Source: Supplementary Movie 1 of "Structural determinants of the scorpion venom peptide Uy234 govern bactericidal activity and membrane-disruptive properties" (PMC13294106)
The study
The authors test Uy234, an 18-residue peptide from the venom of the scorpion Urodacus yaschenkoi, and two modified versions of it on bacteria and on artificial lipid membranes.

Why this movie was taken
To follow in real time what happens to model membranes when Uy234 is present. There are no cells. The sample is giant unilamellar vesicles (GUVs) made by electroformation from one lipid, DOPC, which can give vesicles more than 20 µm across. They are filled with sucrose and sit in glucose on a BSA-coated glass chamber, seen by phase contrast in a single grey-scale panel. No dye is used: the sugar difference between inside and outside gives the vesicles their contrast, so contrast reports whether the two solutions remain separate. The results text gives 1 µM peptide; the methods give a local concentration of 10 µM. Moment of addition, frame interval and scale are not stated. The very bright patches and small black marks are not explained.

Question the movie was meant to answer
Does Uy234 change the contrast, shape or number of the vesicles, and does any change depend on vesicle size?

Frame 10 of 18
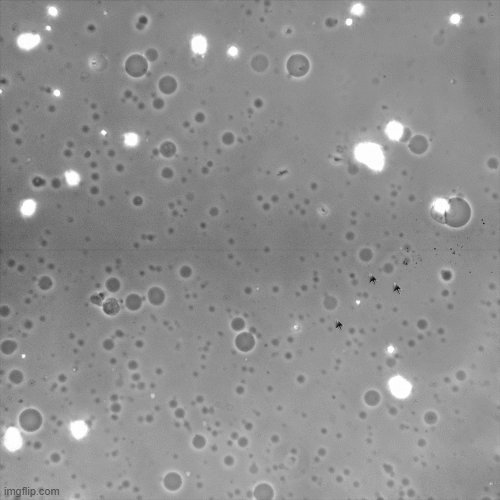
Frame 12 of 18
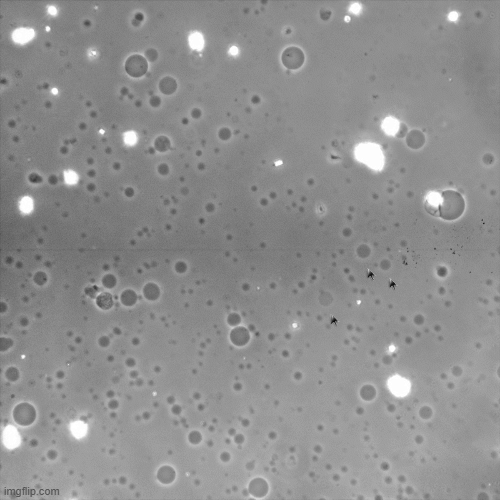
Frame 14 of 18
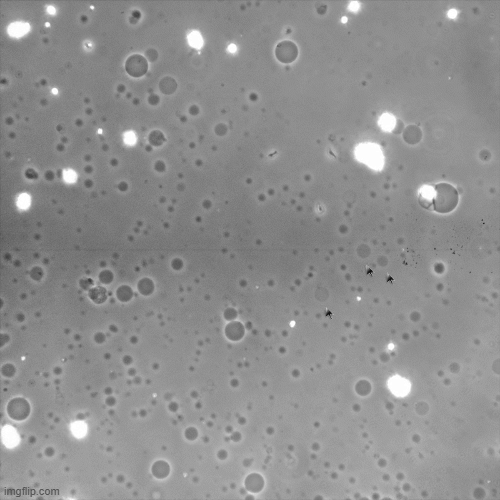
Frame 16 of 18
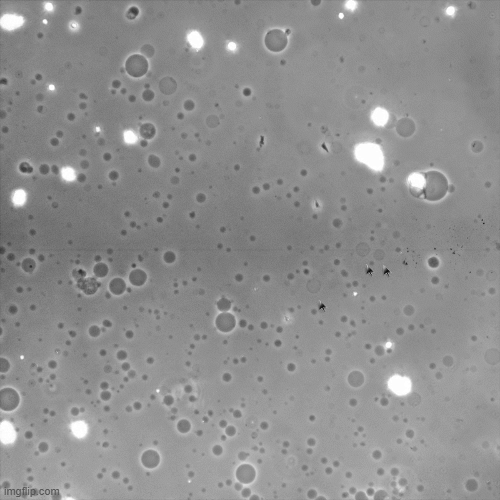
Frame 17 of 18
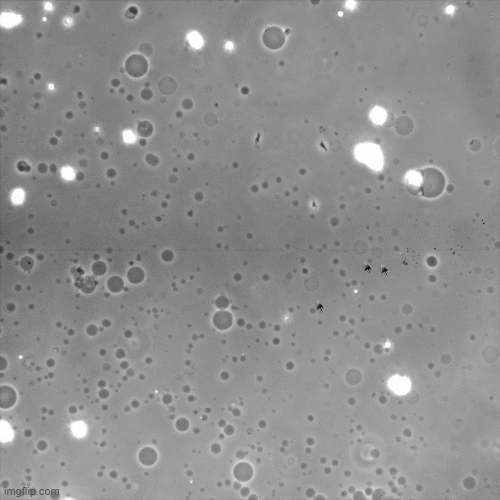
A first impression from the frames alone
Apparent reversed size dependence: many small vesicles keep their sucrose while larger ones empty. Seen: in frames 16 and 17 many small vesicles are sharp and dark while several medium ones are faint rings. Known: with equal permeability per membrane area a smaller vesicle should equilibrate faster, and a single pore of given size should empty a small volume much sooner. Inference: defects may be rare events whose chance scales with membrane area, or small vesicles may be more often multilamellar, under lower tension, or reached by less peptide. Flow brings vesicles in and out and focus changes, so small-vesicle losses could be under-counted.

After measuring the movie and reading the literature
Small vesicles often stay full where medium ones empty
In one movie of a venom peptide acting on simple lipid bubbles, eleven medium-sized bubbles lose their sugar while about 28 of 40 tracked smaller bubbles close to them stay dark, although evenly leaky membranes should empty small bubbles first.

The vesicles in this movie are plain DOPC bubbles whose darkness reports trapped sucrose. If Uy234 made every membrane equally leaky, small bubbles should pale first, having more membrane per unit volume. The first reader saw the reverse, and the pixels partly bear this out.

The cause cannot be tested here: there is no membrane dye to count bilayers, no peptide-free field and no time stamp, and focus moves. The other two movies show one pipette-held vesicle each, so the pattern rests on one field.

The 18 frames hold 14 separate images. Objects drift together, so frames could be registered. Eleven medium vesicles, radius 5.5-9.5 pixels, pale one at a time, all in the upper or right field. Around them, 28 of 40 small vesicles (radius 2.5-4.5) kept over 0.7 of their contrast; 12 did not, against 9 of 66 in the unaffected lower left, where loss is mostly tracking error. This replaces my earlier 38:4 count, which favoured survivors. In the right half, after removing two mis-tracked objects from the faded tally, five of seven medium tracks faded against one of 24 of radius 3-5; with a milder cut-off it is five of 24.

Several measurements limit the claim. Dark small objects on the right fell from 98 to 73, and from 58 to 24 below 2.5 pixels, while faint ones rose. Among 13 vesicles above 4.5 pixels, fading did not track radius. So small vesicles leak less often than medium ones over radius 2.5-4.5; they are not immune, and nothing can be said for the smallest.

Uniform permeability would leave a 3-pixel neighbour with at most about a quarter of its contrast, so it does not fit if the small ones are single-bilayer. Separate leakage events favouring larger vesicles would fit. So would extra bilayers in small vesicles or less peptide near the glass. Focus does not explain it, since first and late frames are both sharp, and sideways position alone does not, given the close neighbours.

The paper says large vesicles collapse and "the smallest ones", marked by black arrows, are only permeabilised. Late in the movie those arrows sit by medium vesicles. The persisting smaller ones are not mentioned; Figure 6 has no size axis, and the supplementary figures show no vesicles. The nearest single-vesicle study I read selects one size.

This is a real, modest pattern that qualifies the authors' size statement. A lamellarity stain and a timed size series would decide its cause.

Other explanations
(a) Small dark bodies are more often multilamellar, nested or dense lipid. For: a few are very dark with strong halos (e.g. y276,x446); electroformed samples are mixed (established knowledge). Against: most look like plain discs and some fade. Not excluded. About 0.3.
(b) Peptide gradient or position. For: all 11 faded vesicles lie in the upper/right field and the lower left is unaffected. Against: within 45 px of faded ones, 28 of 40 small vesicles persist. Height remains open: small vesicles may sit closer to the glass. About 0.15.
(c) Under-counting because emptied small vesicles vanish. For: 98->73 and 58->24 dark small objects, 4->27 faint ones on the right, and 12/40 versus 9/66 loss. Against: individually followed small vesicles persist beside faded medium ones. It shrinks the difference, and for r<2.5 px could abolish it. About 0.12 as full cause.
(d) Focus artefact. Against: small-vesicle contrast similar in frames 1 and 17 (30.9 and 28.5, r 2.5-3.5, right), and medium vesicles on the left keep contrast in the same frames. Under 0.03.
(e) Higher tension in larger vesicles: cannot be tested here.

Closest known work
Nearest: PMC13294106 (source, opened). Same movie; it reports large = lysis and "smallest" = permeabilised. New here: still smaller vesicles beside the permeabilised ones mostly keep contrast (28 of 40).
PMC9280716 (passages read): thousands of single-GUV leakage events with antimicrobial peptides; traps select 20-25 um vesicles, so size was nearly fixed; no size trend in those passages.
PMC3705284 (passages read): melittin on single giant liposomes, PC included; shape change, shrinkage, pores; no leakage-against-size comparison in those passages.
PMC9692774 (passages read): GUVs 8-30 um with peptides; no size dependence there.
PMC9040846 (keyword check only): GUV rupture under tension; no match to the size phrases tried.
PMC12415194 (abstract opening only): graded versus all-or-none leakage; related idea, not opened.
Ten searches of openly licensed titles and abstracts; subscription work on vesicle size and pore-forming peptides could have been missed.

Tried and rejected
Template tracker suggested 78% loss of the smallest vesicles; blur and drift error. Detection-linking tracker gave many identity swaps on montage. Kept: registration with one-to-one assignment and visual checks. Rejected: convex-hull comparison (11 of 12 medium against 18 of 44 small, p=0.002), since the hull was drawn round the faded vesicles; within it, small loss (18/44) did not differ clearly from the lower-left control (24/83, p=0.23). Rejected: 38:4 neighbour count, survivor-biased and double-counted; 6/7 right-half count, two mis-tracked. No support for size predicting fading depth above r 4.5 px.

